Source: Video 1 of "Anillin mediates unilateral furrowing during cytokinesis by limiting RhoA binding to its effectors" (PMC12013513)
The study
The authors film the first division of the one-cell C. elegans embryo and test what anillin (ANI-1), a multidomain protein that binds the small GTPase RhoA (RHO-1 in worms), does to contractile ring proteins and to how the cleavage furrow ingresses.

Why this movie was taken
It is part of the first description of what ANI-1 depletion does to myosin at the cell cortex. Two embryos are shown side by side: control on the left, ani-1(RNAi), depleted of ANI-1, on the right. Both express endogenously tagged NMY-2::mRFP (non-muscle myosin II), shown in grey; brighter means more myosin. Spinning disk confocal, 100x objective, focused on the cortical plane rather than the cell centre; embryos mounted on agar pads. One image every 2.5 s. The printed clock gives seconds after nuclear envelope breakdown (NEBD) and runs from 105 to 250 s, starting around anaphase onset. No scale bar is visible in the frames supplied.

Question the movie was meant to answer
Does depleting ANI-1 change the amount or distribution of cortical NMY-2 during the first division, and if so where and when?

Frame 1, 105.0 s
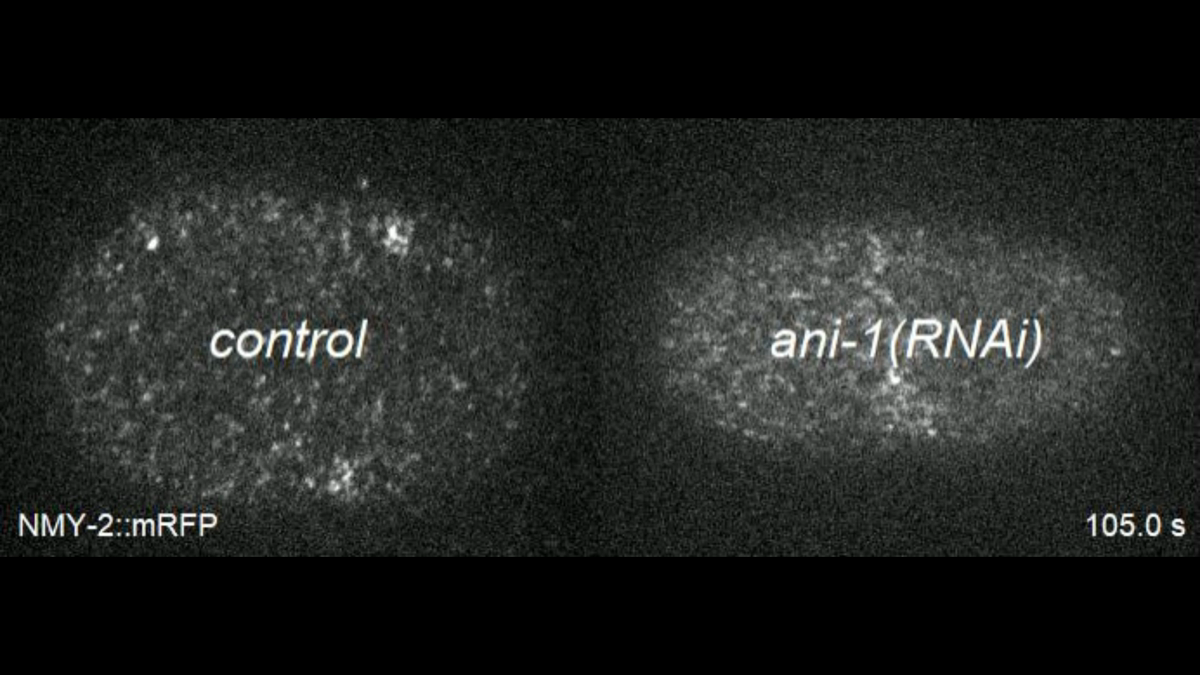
The one-cell *C. elegans* embryo is about to build a contractile ring from its actomyosin cortex. In this system, spindle signals and centralspindlin promote RHO-1 activation by ECT-2 at the equator. Active RHO-1 then drives actin assembly through the formin CYK-1, and Rho kinase activates NMY-2, which assembles into filaments that pull on actin. ANI-1 can bind RHO-1, myosin, actin and septins, so it could simply crosslink the ring or could also tune how much RHO-1 signal reaches myosin. Depleting it tests whether cortical NMY-2 changes in amount or place.

At 105 s, around anaphase onset, neither embryo has a continuous myosin band or a visible furrow. The control cortex carries NMY-2 in discrete puncta spread over most of its surface, with brighter clusters on opposite flanks, both posterior of mid-length (about 60% and 70% of the way back), possibly the first equatorial recruitment or leftover cortical foci. In the ANI-1-depleted embryo, NMY-2 already forms a loose, broken line of clusters across mid-length, and puncta are denser in one half, probably the anterior. Myosin can therefore reach the cortex and cluster there with ANI-1 depleted. One frame cannot show a difference in amount, especially as the two embryos present different areas of cortex in focus.

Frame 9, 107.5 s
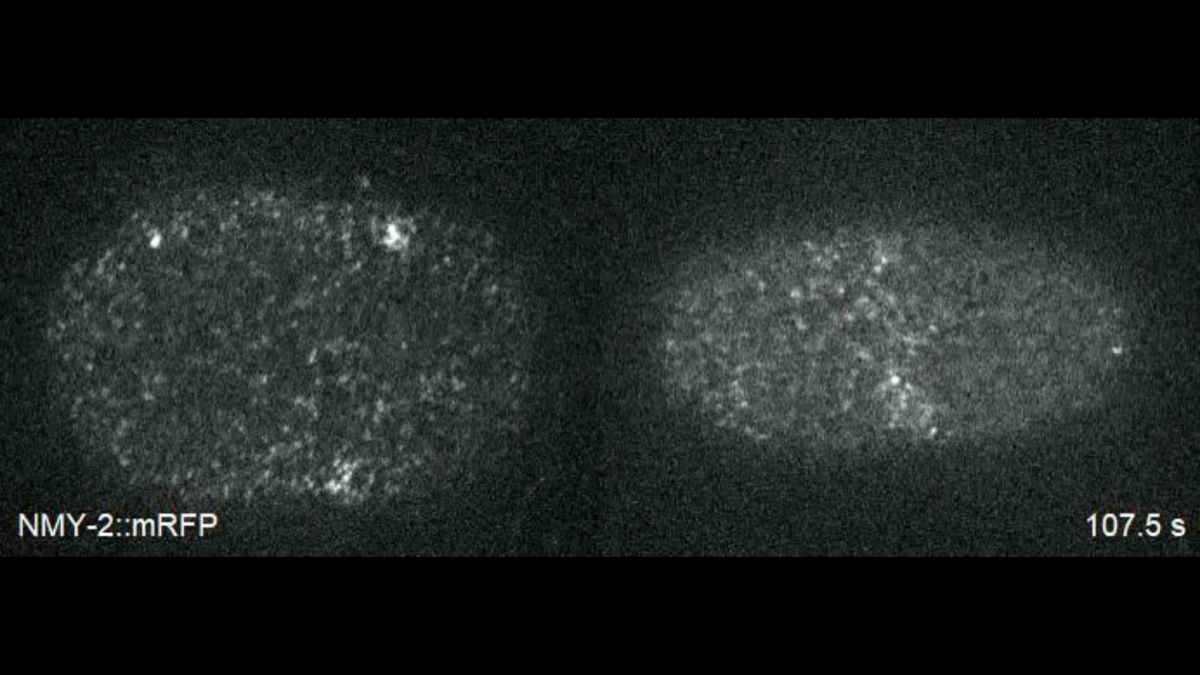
Both embryos are still in the patchy phase, with no sign yet that NMY-2 has joined into a band or that either cortex is furrowing. Over 2.5 s the brightest control clusters on the two flanks stay in place, while many small puncta change pattern. Known myosin filament turnover and short-range cortical movement could explain this, but individual puncta cannot be followed at this interval. Control puncta also look sparser over the central cortex, which could simply reflect a slight focus change.

In the ANI-1-depleted embryo the loose equatorial line is now more broken, though its densest patch persists on one flank, so these early clusters have not been stabilised into a ring. NMY-2 puncta fill one half and largely stop near the equator, leaving the other half smoother. This fits the known anterior enrichment of myosin set up by PAR polarity, suggesting that this asymmetry survives ANI-1 depletion.

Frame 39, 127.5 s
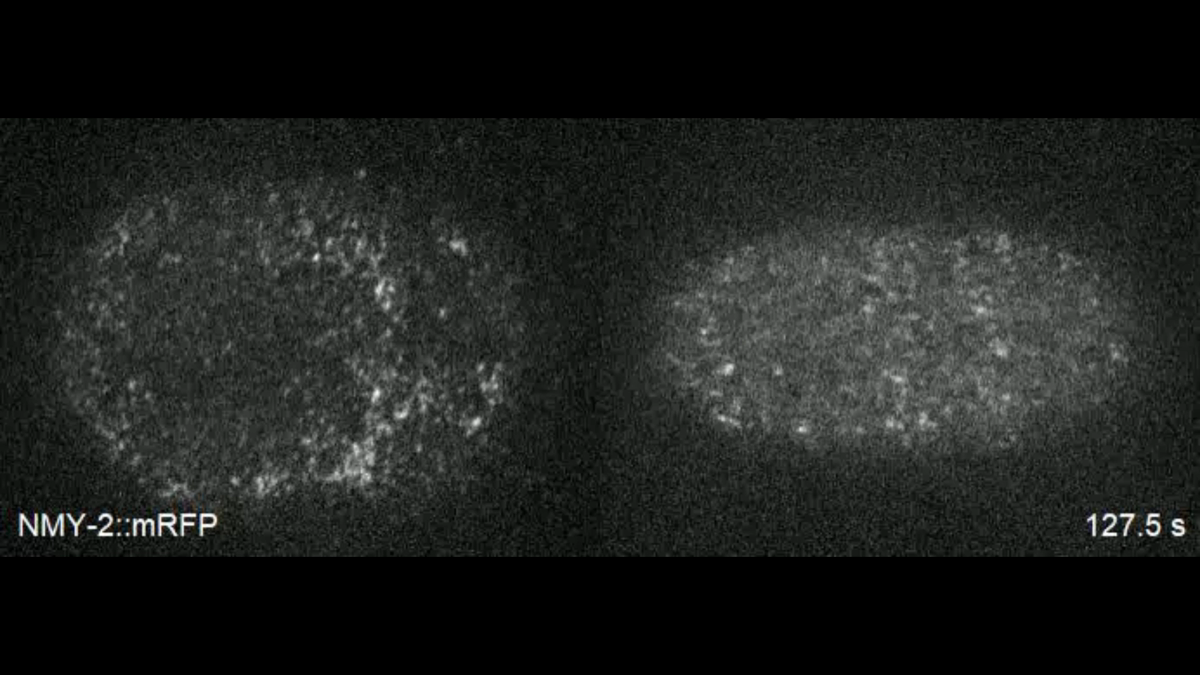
The control embryo is starting to assemble its contractile ring. From about 117 s a thin strand of NMY-2 extends inward from one flank cluster while foci gather from the other, and by 127.5 s they form a broken line across the cortex, off-centre toward the probable posterior. Local RHO-1 activation probably drives this, but from about 112 s the whole visible cortex also turns slowly around the circumference, by 3-4% of embryo length by 127.5 s, which helps carry flank foci into view. Puncta meanwhile thin over the anterior central cortex, either because filaments disassemble where RHO-1 activity is low or because this plane cuts just under the cortex there.

The ANI-1-depleted embryo goes the other way. Its equatorial line fades by about 122 s, and NMY-2 foci then brighten across both halves, including the once smooth one. That line now looks more like a remnant of polarised cortex than early ring assembly, and the asymmetry I thought survived is no longer evident. Myosin still forms cortical foci but is not yet concentrated at the equator; whether this is delay or failure is open.

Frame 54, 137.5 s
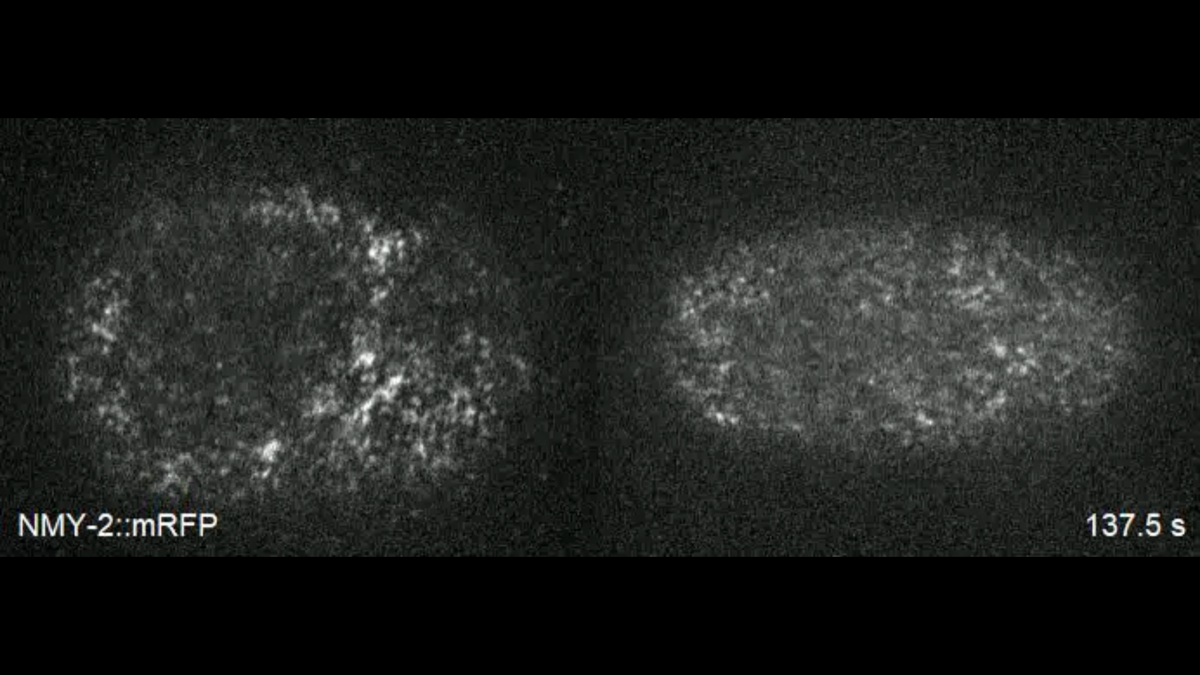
The control's equatorial cortex is both moving and compacting. The bright foci of the broken NMY-2 line travel together around the embryo's circumference, by about 7% of its length in 10 s and faster toward the end, while its outline stays put; a posterior focus near the leading flank vanishes, probably carried out of the plane. This fits the whole-cortex rotation known from mitotic exit in one-cell embryos (PMC6063732), probably driven by actomyosin torque. Flow therefore contributes to where foci sit, alongside local recruitment. Meanwhile separate foci merge into an oblique, nearly continuous bar, as expected if contraction gathers and bundles filaments. NMY-2 persists near the anterior pole, and no clear furrow is visible.

The ANI-1-depleted embryo now begins to pattern its myosin: foci thin over the mid-anterior cortex and gather loosely in the probable posterior half and at the opposite pole. This favours delayed or weakened recruitment over none. Its brighter foci barely shift and form no bar, but one embryo cannot show that rotation needs ANI-1.

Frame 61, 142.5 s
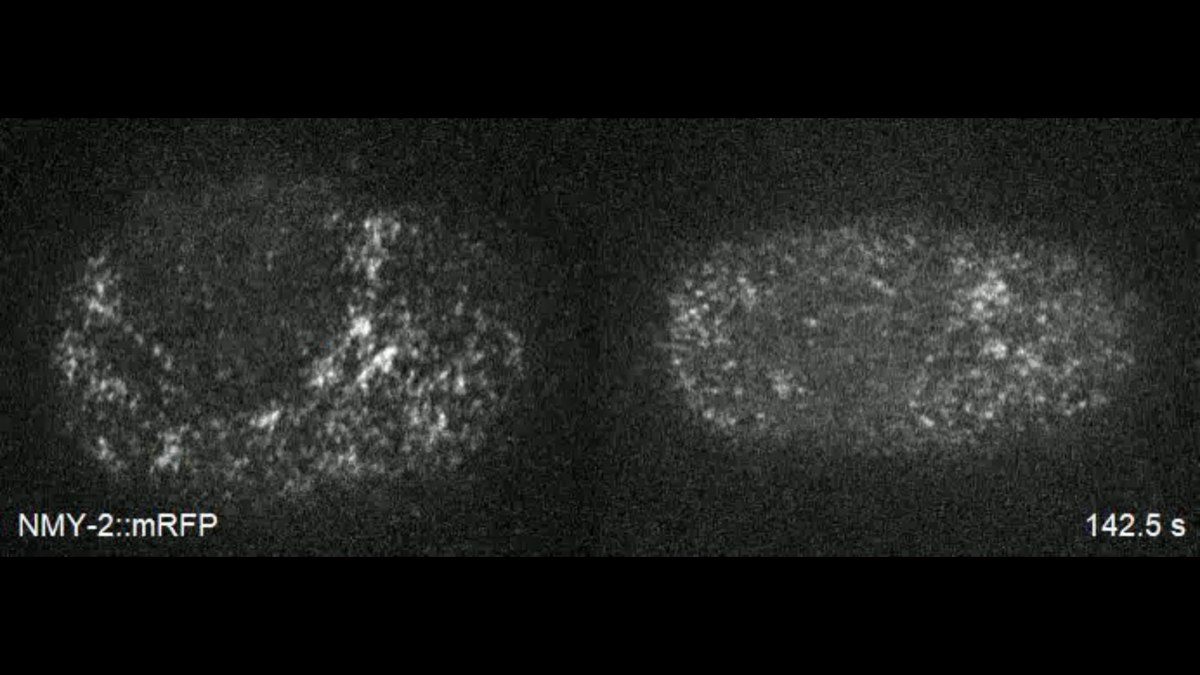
The control cortex keeps rotating as one sheet while its ring myosin holds together. The oblique NMY-2 bar, the flank cluster and the anterior foci all shift the same way around the circumference, the bar by about 6% of embryo length in 5 s against about 7% over the previous 10 s, and an arc of foci on the leading anterior flank is lost, probably carried out of the plane. The edge of the myosin-poor anterior patch moves with these foci, so I now favour real local loss or exclusion of myosin over my earlier alternative, a plane cutting beneath the cortex. In embryos compressed between plates, NMY-2 likewise spares the flattened surface, then sweeps onto it by rotation behind a moving front (PMC6803361), so mounting pressure may shape this pattern. The bar is little longer and no furrow is visible, so transport dominates this interval.

In the ANI-1-depleted embryo, foci keep thinning across the mid-anterior cortex, while those in the probable posterior half brighten into a loose, broken column. This supports equatorial recruitment without ANI-1, but still as separate clusters, with almost no rotation. Delay and weaker bundling both remain possible.

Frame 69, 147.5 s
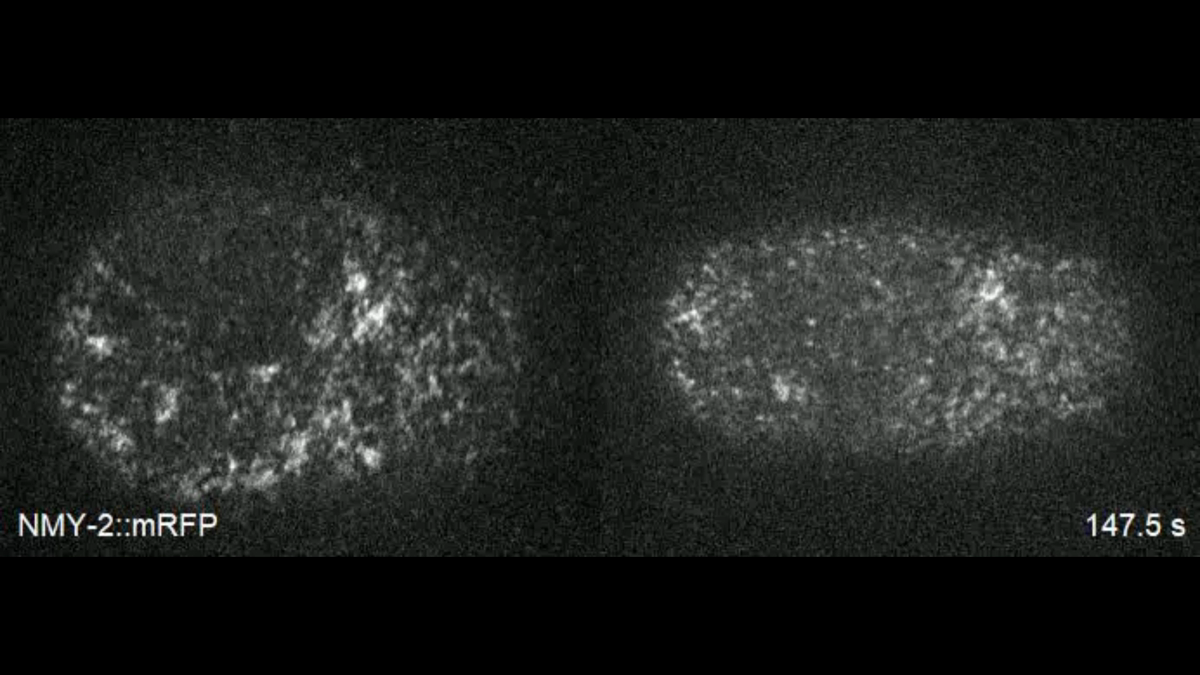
The control cortex is now rotating faster. The equatorial bar, the anterior foci and the edge of the myosin-poor patch all travel the same way around the circumference, by about 9% of embryo length in 5 s, roughly one and a half times the previous rate. The leading flank cluster fades as it reaches the edge, while a chain of NMY-2 foci appears at the trailing flank, running from the anterior cortex toward the equator. Rotation probably carries much of this chain into the plane, although its brightening also allows local assembly. Myosin-rich cortex therefore seems to extend around much of the circumference, but the equatorial foci are still separate and no furrow is clear. The acceleration probably reflects rising actomyosin torque, which this movie cannot test directly.

In the ANI-1-depleted embryo, one compact equatorial cluster persists and sharpens, but the other column clusters dim into a fine posterior meshwork. The column I described was thus not consolidating. NMY-2 can sustain local clusters here, including one at the mid-anterior cortex, without joining them into a band, and this cortex still barely rotates.

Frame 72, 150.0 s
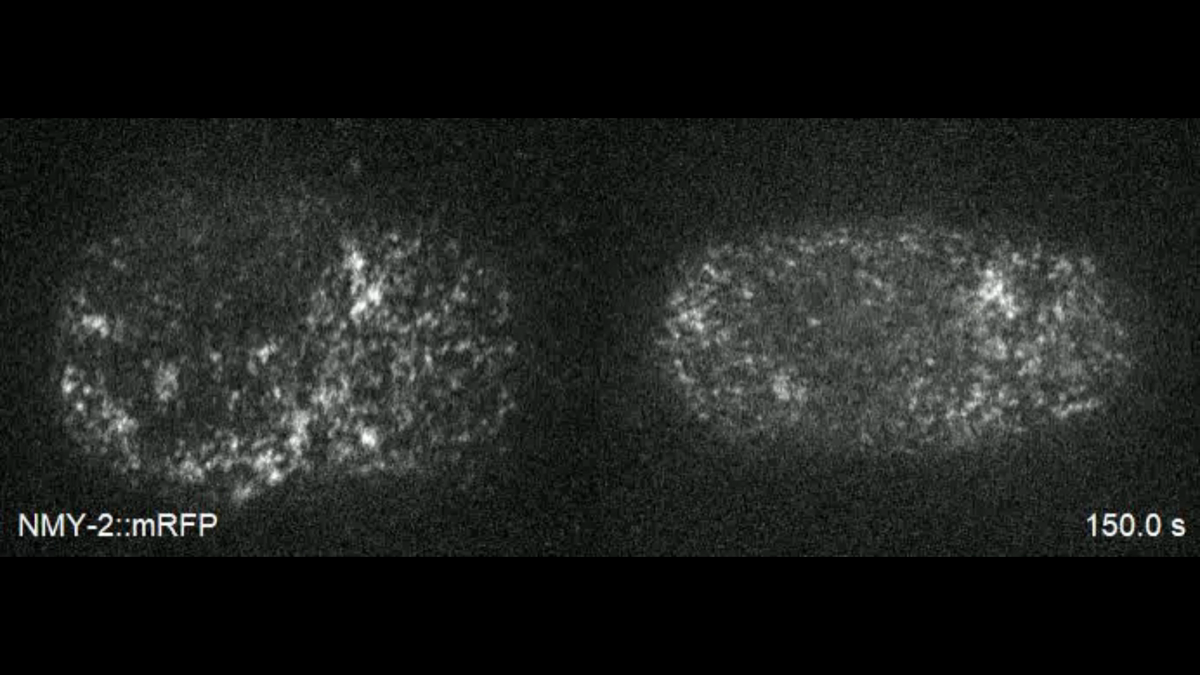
The control cortex keeps turning as one coherent sheet, at about the rate reached in the last interval. Upper and lower equatorial clusters, a focus just behind them and the anterior foci all move the same way by about a twentieth of embryo length in 2.5 s. Their spacing barely changes, so rotation rather than equatorial compaction still dominates. New NMY-2 foci come into view at the trailing flank, as expected if rotation carries them in. Within the sheet, a diffuse cluster beside the upper equatorial foci dims while its neighbours stay bright, suggesting local filament disassembly alongside transport. NMY-2 now forms an oblique, broken zone across most of the visible equatorial cortex, with a wide weak stretch in the middle and no clear furrow.

In the ANI-1-depleted embryo, the equatorial and mid-anterior clusters persist almost in place, while small changes in the posterior meshwork are no larger than its usual flicker. NMY-2 has neither joined these clusters into a band nor clearly increased here.

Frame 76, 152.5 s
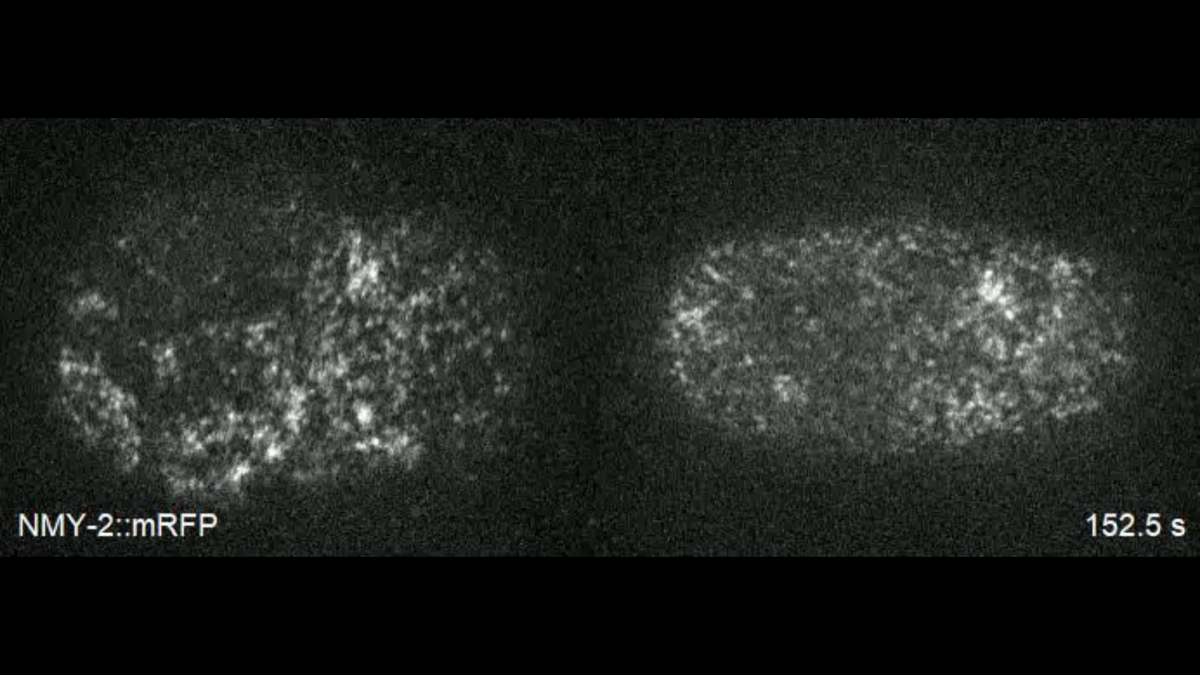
The control cortex keeps turning at about the previous rate. Equatorial, posterior and anterior NMY-2 foci all move the same way by about a twentieth of embryo length in 2.5 s. Their shared motion suggests a mechanically connected cortical network, with no sign yet that the equatorial myosin turns separately. A short row of foci brightens just posterior to the equator at the trailing flank. It was already faintly present in the last frame and lies where rotation should bring it, so entry into the focal plane probably explains much of the gain, without excluding filament assembly. The equatorial zone remains oblique and weakest in its middle, and no furrow is evident.

The ANI-1-depleted embryo's equatorial and mid-anterior clusters hold position. Foci on the flank opposite its equatorial cluster look slightly stronger, but the change is within the usual flicker. Its myosin therefore still persists locally without linking across the equator.

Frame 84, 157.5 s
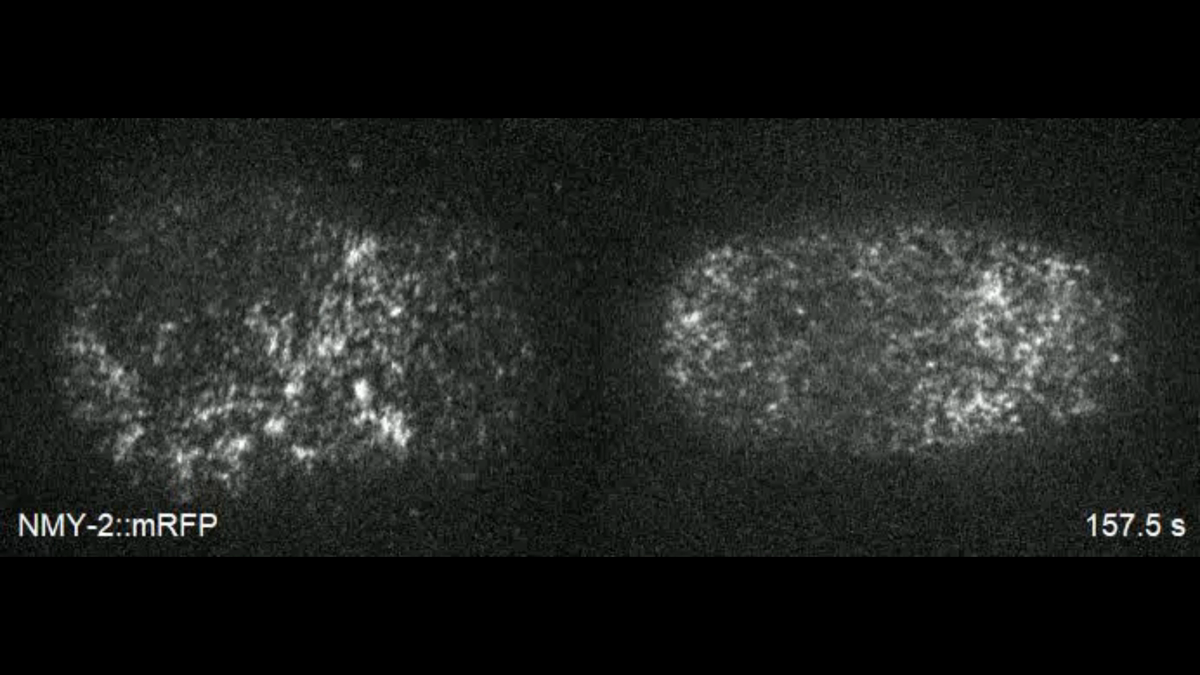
The control's whole-cortex rotation is slowing while its equatorial myosin starts to compact. Equatorial, trailing-flank and upper foci still move together, but by only about a twentieth of embryo length over 5 s, half the earlier rate and less in the second step. Torque may be falling, or a stiffening, aligning network may be resisting it. At the trailing flank, the spread row of NMY-2 foci gathers into a compact oblique cluster and a new focus appears nearby. Rotation can explain the arrival; the gathering suggests local contraction or bundling. Fine posterior puncta and the anterior-most foci dim, by disassembly or by leaving the plane. The equatorial zone remains broken, with no clear furrow.

In the ANI-1-depleted embryo, the mid-anterior cluster breaks up within 2.5 s and the equatorial cluster loosens, so local clusters were less durable than I suggested. Foci brighten around and behind the latter, making a broad posterior-equatorial zone, consistent with myosin recruitment that spreads rather than focuses. Rotation remains barely detectable.

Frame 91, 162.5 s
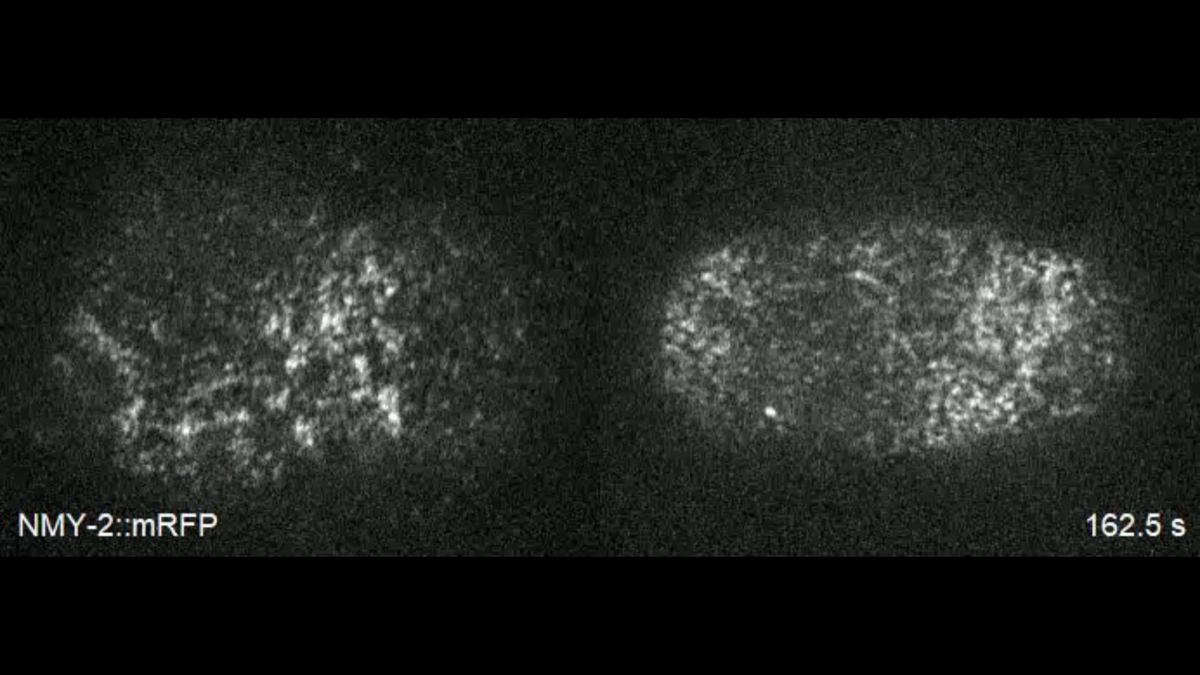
The control's equatorial cortex is now compacting along the embryo's long axis while it rotates. NMY-2 foci on the anterior and posterior sides of the zone draw together by 1-2% of embryo length, most of it from the posterior side. Small but consistent across several foci, this shift suggests flow toward the equator with local contraction. All still travel around the circumference together, by about a twentieth of embryo length in 5 s, so the slowing I described has levelled off. The leading cluster fades as it nears the edge. Anterior foci align into short strands, probably myosin on bundled actin. The equatorial zone stays gapped, without a clear furrow.

In the ANI-1-depleted embryo, the brightest equatorial cluster loosens into a finer meshwork, leaving a broad posterior-equatorial zone that does not narrow. Thin myosin strands appear near the former mid-anterior cluster, so linear arrays can still form here. A nearby bright punctum strengthens while drifting about 1% of embryo length toward one flank, and myosin near the anterior pole moves the same way at the same rate. This cortex is therefore starting to turn, very slowly and opposite to the control's direction, while its equatorial zone stays still. Recruitment thus continues, but compaction into large foci looks weaker than in the control.

